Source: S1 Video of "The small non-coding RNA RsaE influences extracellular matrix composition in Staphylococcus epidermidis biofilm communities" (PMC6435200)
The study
The authors work with the biofilm-forming bacterium Staphylococcus epidermidis and ask what the small regulatory RNA RsaE does in its biofilms, using RNA sequencing, reporter genes, confocal microscopy, biofilm assays and RNA binding assays.

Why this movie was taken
Bulk RNA measurements do not show where or when single cells in a biofilm transcribe rsaE. Strain PS10, a clinical isolate whose biofilm matrix is the polysaccharide PIA, carries a plasmid with the rsaE promoter fused to the gene for the fluorescent protein Cerulean. Light blue marks bacteria with an active rsaE promoter; grey marks the total bacterial mass (transmission microscopy). A single panel shows a 3D confocal view in a wire-frame box. According to the methods, live cells were grown in a culture dish in rich medium (TSB) at 30 °C and scanned bottom to top in 1 µm steps every 30 min for 19 h; the caption says 20 h in chamber slides. The printed clock runs from 0:00:00 to 18:30:02 (h:min:s) in the last usable frame. Scale bar 10 µm.

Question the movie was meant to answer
When and where is the rsaE promoter active as the biofilm grows?

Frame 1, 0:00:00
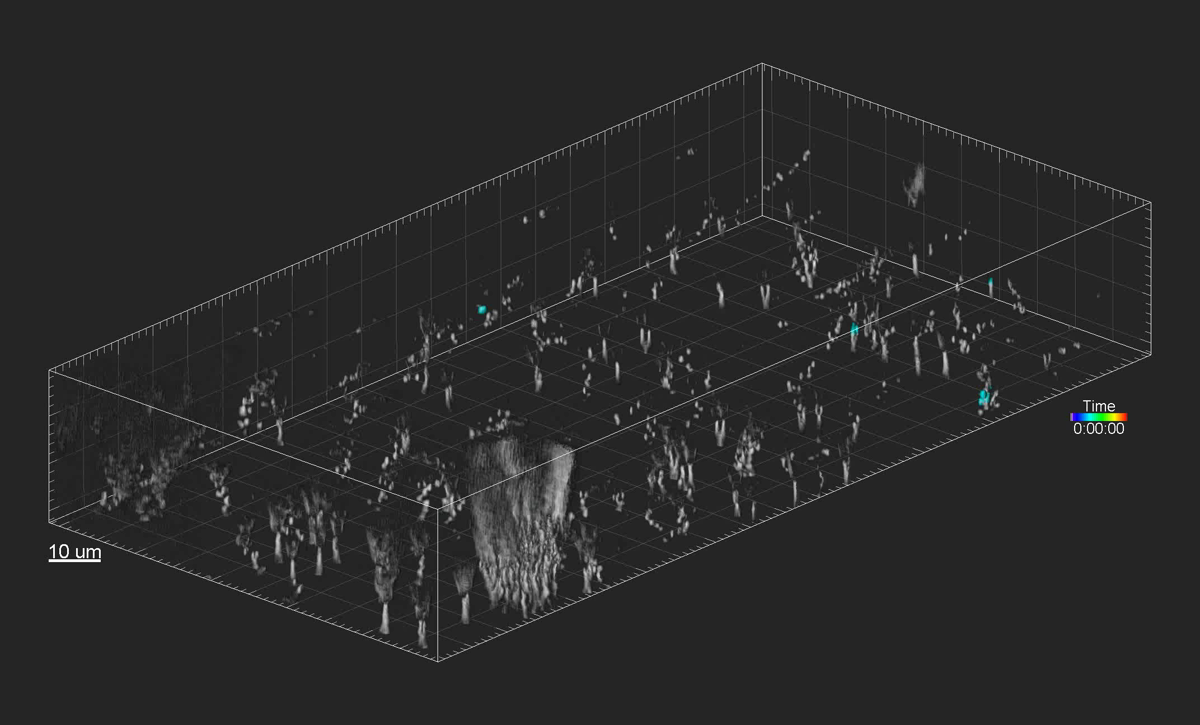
Staphylococcus epidermidis is settling here as the founding population of a biofilm. These roughly micrometre-sized, non-motile cocci stick to a surface, divide, and in PS10 are held together by PIA, a poly-N-acetylglucosamine polysaccharide that the marker does not show. As such biofilms thicken, dense clusters usually consume oxygen and nutrients faster than these diffuse in, so neighbouring cells can come to live in different conditions. RsaE is a small RNA that, in S. aureus, pairs with target mRNAs and affects central metabolism, including the TCA cycle (PMC4409812). The fusion asks which cells transcribe rsaE, and when; because Cerulean must mature and is probably stable, its signal lags promoter activity and can outlast it.

At time zero the cells sit as singles, pairs and short clusters with much bare surface between them, plus one large aggregate at the near edge that was probably seeded as a clump. The tall streaks above cells are largely transmitted light smeared through depth, so they do not show biofilm height. Only about four or five scattered spots carry Cerulean here. The companion recording of the same field, which shows extracellular DNA instead of bacterial mass, finds DNA already inside the big aggregate but Cerulean only in a few spots beside it, hidden here behind its smear. Crowding alone is therefore not accompanied by detectable expression. Those few positive cells may have switched on here or carried Cerulean over from the inoculum.

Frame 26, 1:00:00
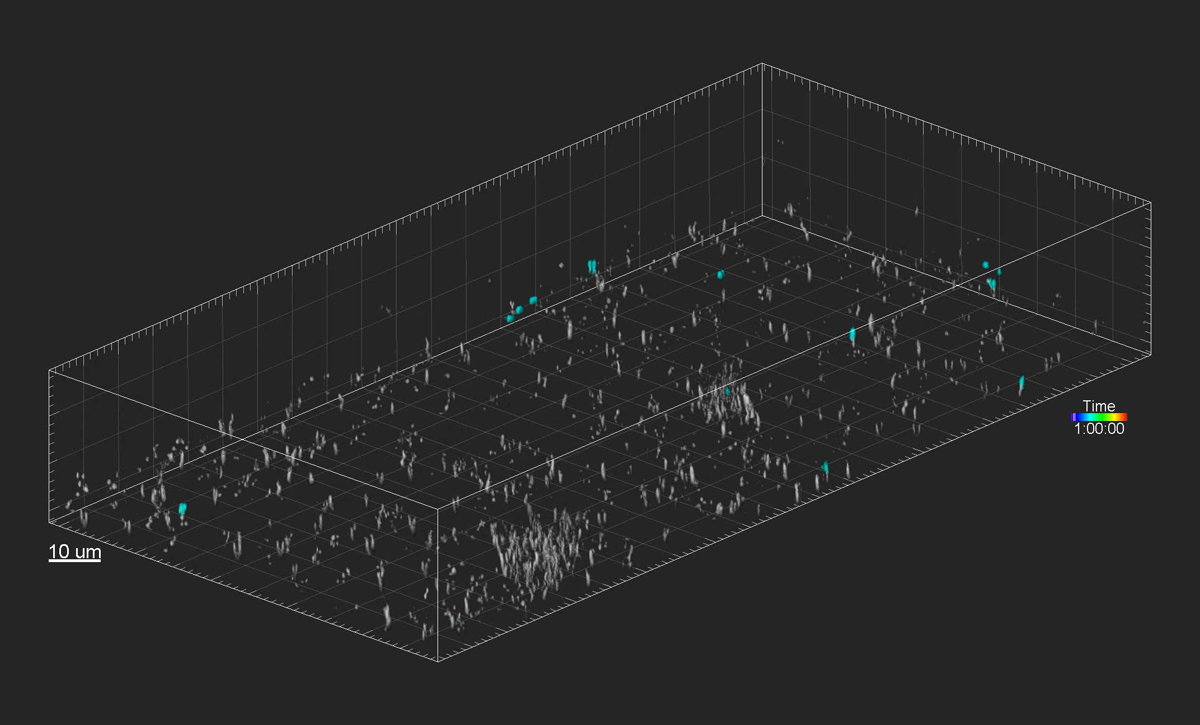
Cells are still colonising the surface: over this hour they spread into a more even layer of small, separate cells across the floor, but with little net gain, since the number of separately visible bacteria is about the same at 0:30 and 1:00. Arrivals and divisions are therefore roughly balanced by losses, or growth is still in its lag after transfer to the dish. The near-edge aggregate persists, and its loss of height mostly reflects less smeared transmitted light, not dispersal. A second, smaller clump now stands out further along the same side.

Cerulean-positive spots rise from about four or five to roughly fifteen by 0:30 and stay there, still a small minority. A few keep roughly the same positions, but many others appear or vanish between half-hour scans. A stable protein should not disappear that fast, so those cells probably moved, detached or hover near the detection threshold; this turnover does not demonstrate promoter pulses. Positives include isolated cells, short groups and one spot in the smaller clump, while the large aggregate remains negative. Early rsaE activity therefore looks sporadic and does not track local crowding, though inherited Cerulean remains possible.

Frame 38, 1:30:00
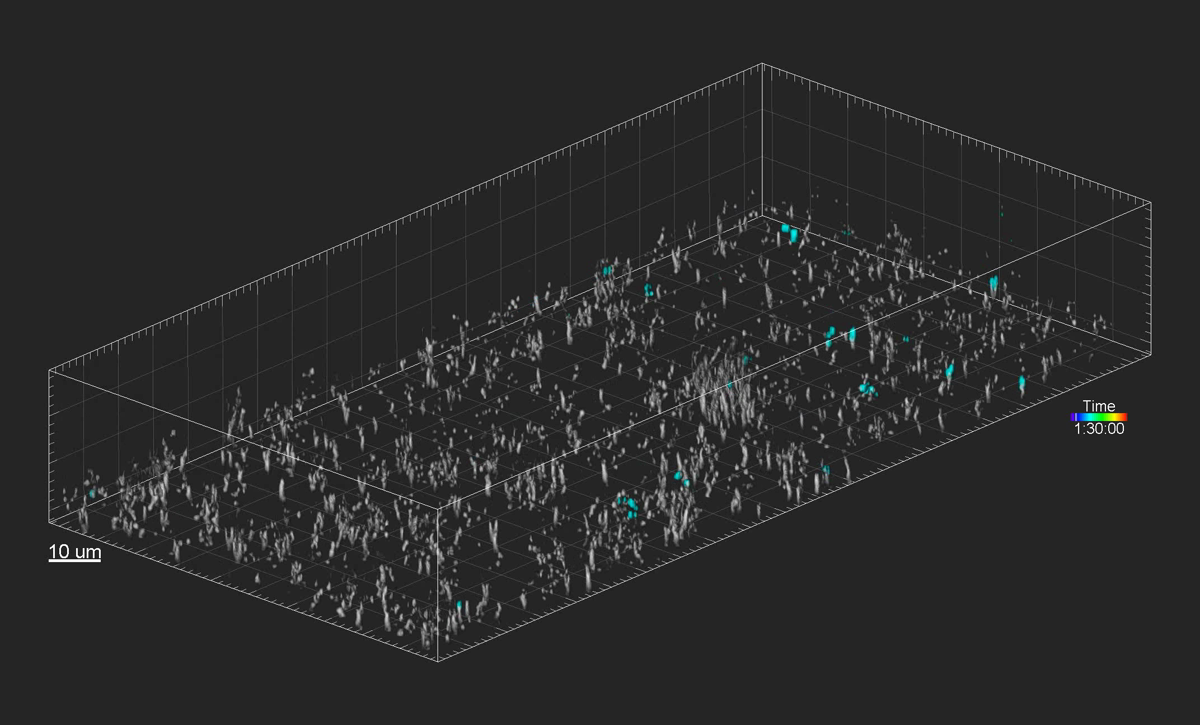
The founding layer is filling in while still being rearranged. Visible attached cells rise by more than half across the floor in half an hour, more than division alone should give at 30 °C, so settling from the medium probably contributes. The large near-edge aggregate has left its place and only scattered cells remain there; its extracellular DNA disappears from that place in the companion recording too, so the loss is real and not a change in transmission contrast. Several Cerulean-positive cells elsewhere keep their positions, so the whole field did not shift: the clump probably detached or was displaced. A looser group further along the edge could be part of it, but the frames cannot establish that. PIA-mediated cohesion between cells evidently did not guarantee firm anchorage to the surface. The second clump stays and looks denser.

Cerulean-positive spots rise from about fourteen to twenty, no faster than total cells, so activity remains rare. A new group of about five positive cells sits beside negative neighbours. They may be related cells that arrived together or switched on locally; division cannot build such a group this quickly from one cell.

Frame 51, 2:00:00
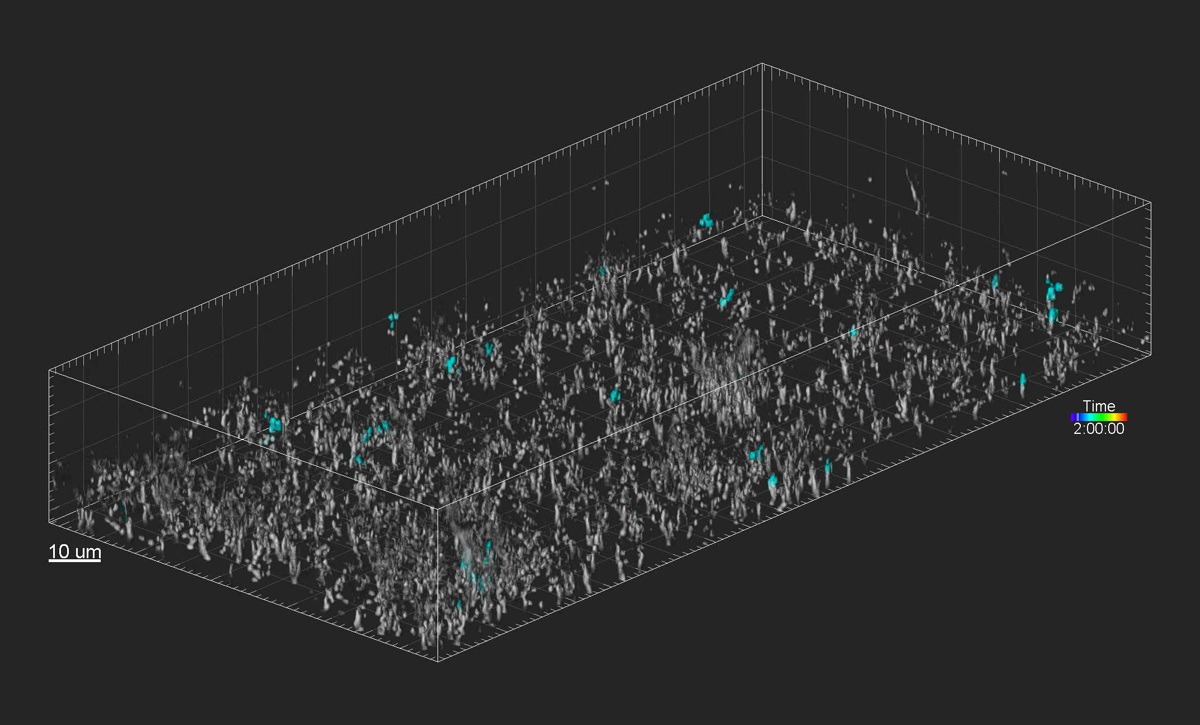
Bacteria are reaching the surface faster than they can divide. The area they cover about doubles in half an hour, most strongly toward the near end, so cells and small clumps are probably still settling from the medium. A dense new aggregate at the near corner fits deposition better than growth in place. It could be the displaced clump, but its path was not recorded.

Cerulean-positive spots rise from about twenty to almost thirty, no faster than total cells, so the active fraction shows no clear increase. About seven spots persist, including the single cell at the near corner, showing that the label can stay with anchored cells. The five-cell group and the pair near it are gone from their places, while new positive groups appear elsewhere, at least one several micrometres above the floor. That favours traffic of already labelled cells over local switching, without excluding it. The corner aggregate holds several faint positives among many negatives, whereas the older clump shows almost none: clustering allows rsaE activity but does not by itself predict it.

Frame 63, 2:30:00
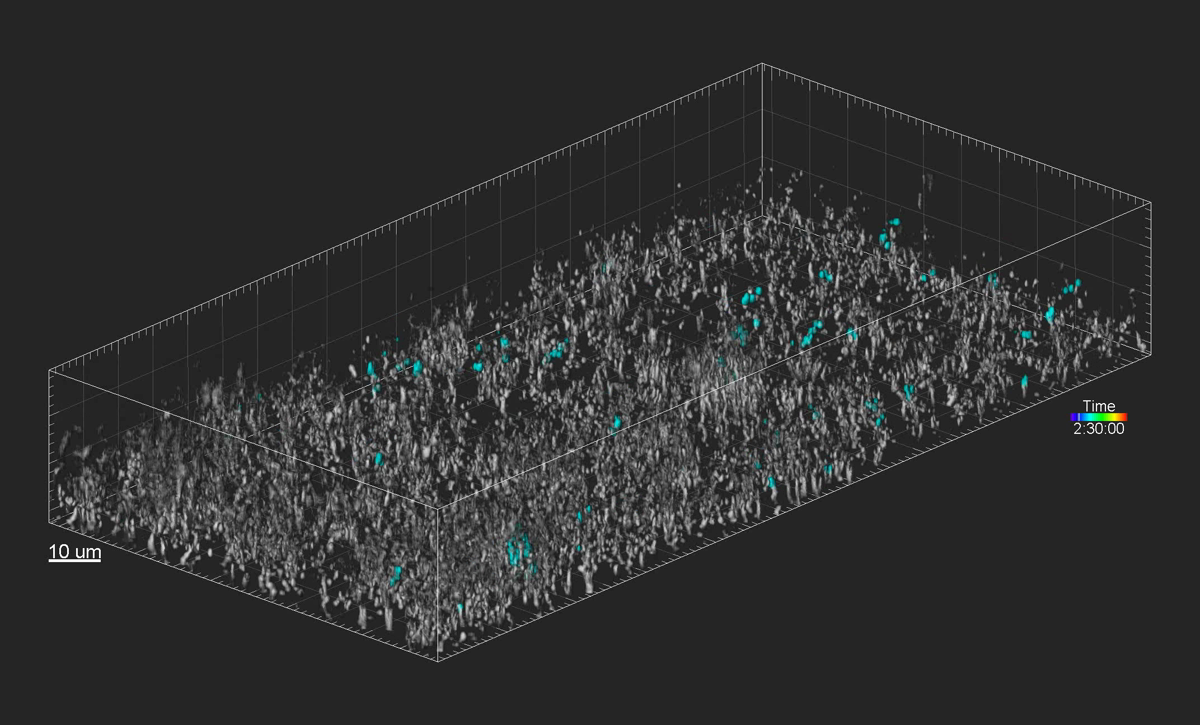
The surface population is closing into a nearly continuous lawn at the near end, where the corner aggregate no longer stands apart from its surroundings. The far half still shows bare floor. This uneven filling again exceeds what half an hour of division should yield at 30 °C, so settling probably still adds cells, with growth contributing.

Cerulean-positive spots double, from almost thirty to more than fifty-five, while bacterial cover grows by only about a third to two fifths. The labelled fraction on the surface therefore probably rises for the first time. Nine or ten spots stay in place, mostly along the long near side and at the far end, while most of the others are new, including short chains and small groups. Complete groups appearing within one scan interval suggest arriving kin that already carried Cerulean, so the rise need not mean promoters switching on here, though local switching or crossing the detection threshold remains possible.

About four in five positives lie in the sparser far half, and few in the dense lawn. The older clump now has a few faint ones at its margin. So far, density is not a trigger for rsaE.

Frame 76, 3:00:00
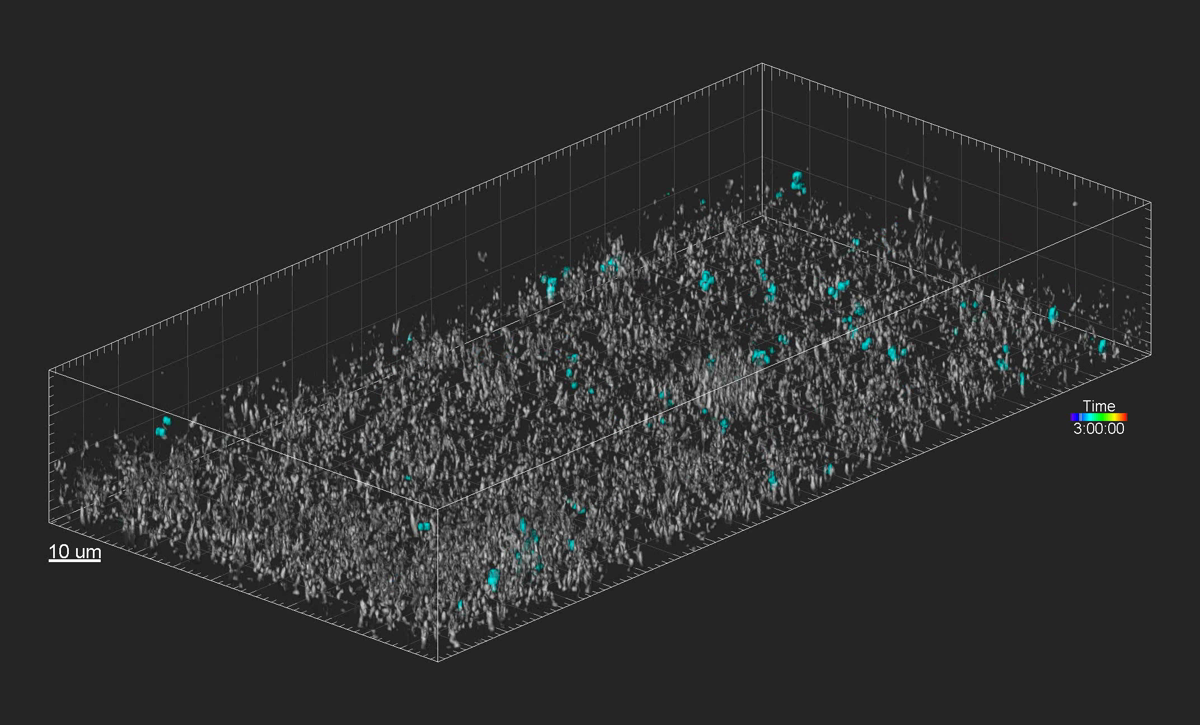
The founding layer is evening out: the far half has lost much of its bare floor, while the near end is no longer visibly thickening. The corner aggregate has merged into the lawn, and several taller patches along the far long side have flattened, so loosely attached cells are probably still being redistributed as others settle and divide. The older clump stays but stands out less as its surroundings fill.

Cerulean-positive spots hold at just under sixty, so rsaE activity remains confined to a small minority. They lie mostly, more than four in five, in the far half, which was the last to fill. About seven persist, mostly along the near long side, including the near-corner cell; nearly nine in ten others have changed place, so the layer is being reworked, not merely filled. The positive group behind the near corner persists, looser and fainter, which could mean that cells shifted, lost label or diluted it by division. At least two new compact positive groups lie several micrometres above the floor, which again fits labelled clumps arriving from the medium. Positives now occur near the older clump's margin, but its core remains largely negative.

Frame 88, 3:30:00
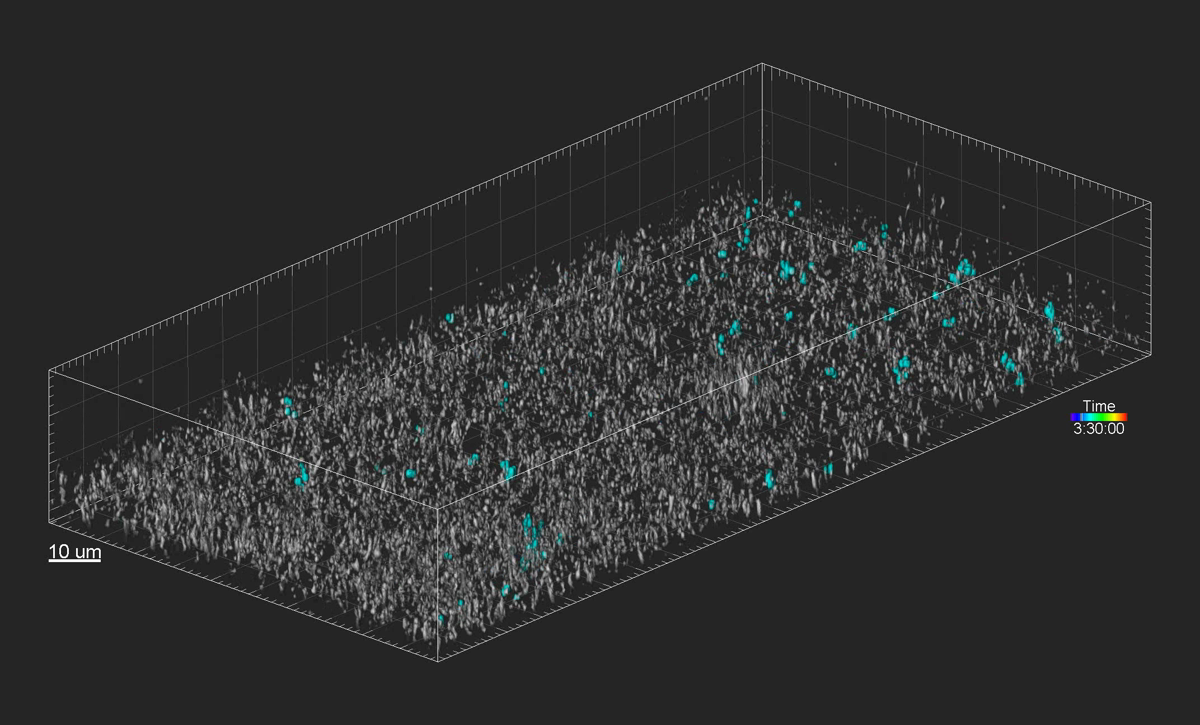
The founding layer is now near an even, thin lawn. Bare floor keeps shrinking in the middle and along the near long side, while the tallest outcrops are lower, so settling and division probably still fill gaps as loose cells rearrange. The older clump holds its place, but its edge blends further into its neighbours.

Cerulean-positive spots edge up from just under sixty to a little over sixty, a small minority, so the rsaE-active population is barely expanding. About seven stay put along the near long side and toward its far end, showing that anchored cells keep their label, and about seven in ten positives still lie in the far half. The positive group behind the near corner also remains and is brighter again, which weakens the idea that it was steadily losing or diluting Cerulean. The raised positive groups at 3:00 have gone from their places, consistent with weakly attached clumps. New positives sit just behind the older clump, yet its core shows at most one or two faint ones, so crowding still does not predict rsaE activity.

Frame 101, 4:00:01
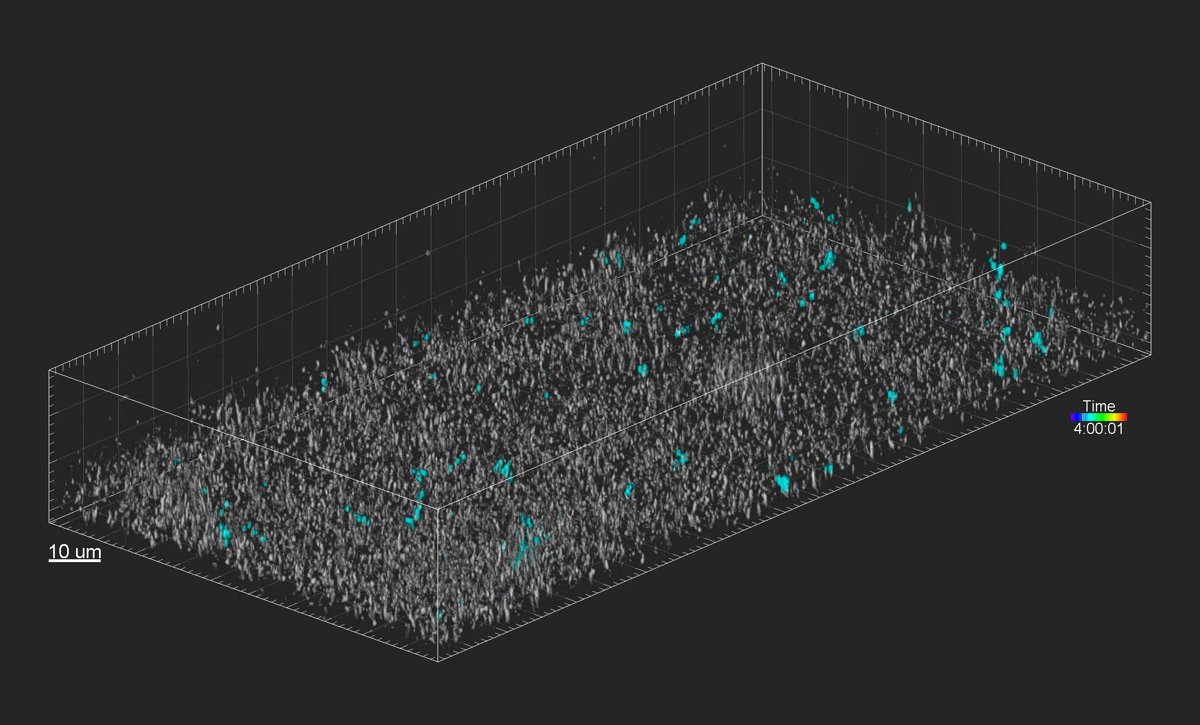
The bacteria are closing the remaining gaps in their founding layer, most visibly in the middle and near half, where a bare pocket beside a positive group has filled. Settling and division probably both still contribute. The far end remains thinner, and the older clump holds its place while its surroundings catch up.

Cerulean-positive spots rise from a little over sixty to about seventy-five, slightly more than the bacterial cover does, so rsaE-active cells are still rare but at least keep pace with the lawn. The group behind the near corner persists, intermingled with negative cells, and so do its neighbour further in and a few spots along the near long side. Sharing crowded surroundings is therefore not enough to equalise expression.

Most others changed: only about one position in ten is kept. New short chains and groups lie within the dense near end, so the earlier bias toward the sparse far half is weakening. Near the far end, a new string includes cells several micrometres above the floor, probably a labelled clump that arrived or was displaced rather than local switching.

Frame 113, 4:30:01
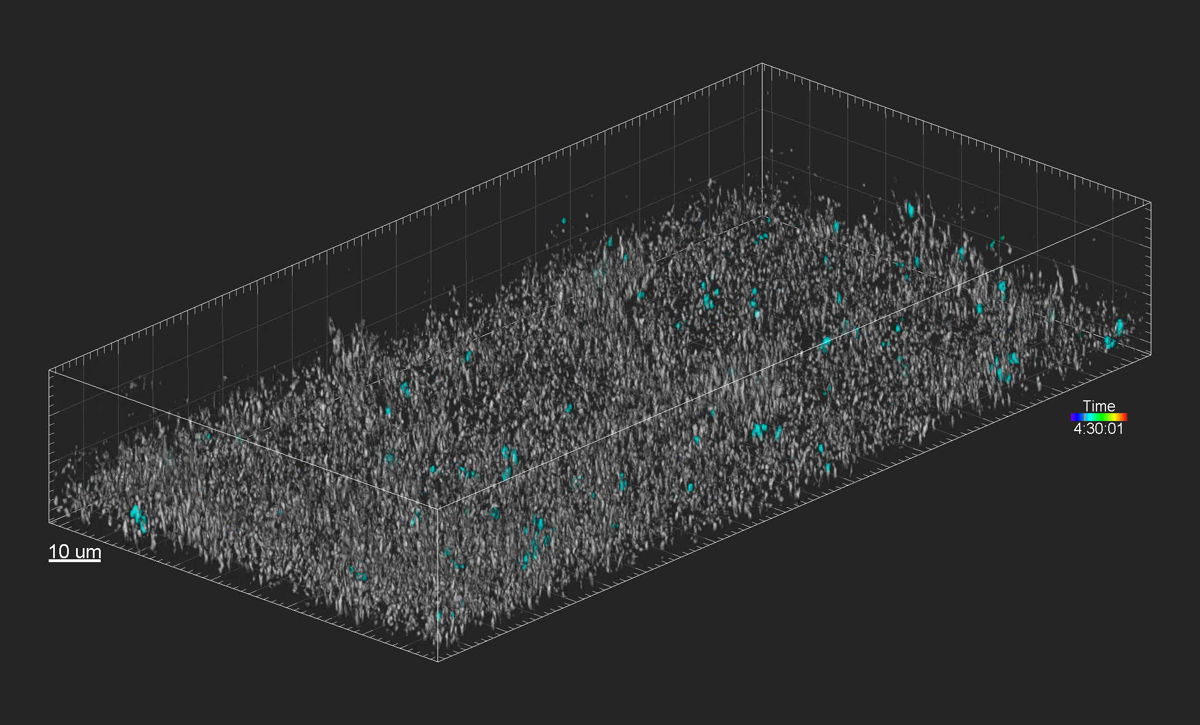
The bacteria now cover almost the whole floor, and the lawn thickens noticeably within half an hour, most clearly through the middle and along the near long side. Division is probably contributing more as the population grows, with settling still adding cells. A taller outcrop appears along the far long side, too abruptly to be easily explained by growth in place, so it was probably deposited. The older clump has almost merged into its surroundings.

Cerulean-positive spots number almost eighty here, many small or faint, and over ninety in the companion recording, where bacterial mass does not cover them. The dense lawn thus begins to hide labelled cells, and the active population grows roughly with the biofilm instead of lagging behind it. The group behind the near corner and its neighbour further in persist, as does the base of the far-end string. Most of that string's raised cells have left their places, supporting the idea of a loosely attached clump. The bright group beside the near long side is also gone, while compact groups have appeared near two other corners. Closing the lawn has not brought general promoter activation, and arriving labelled cells remain a plausible source of new positives.

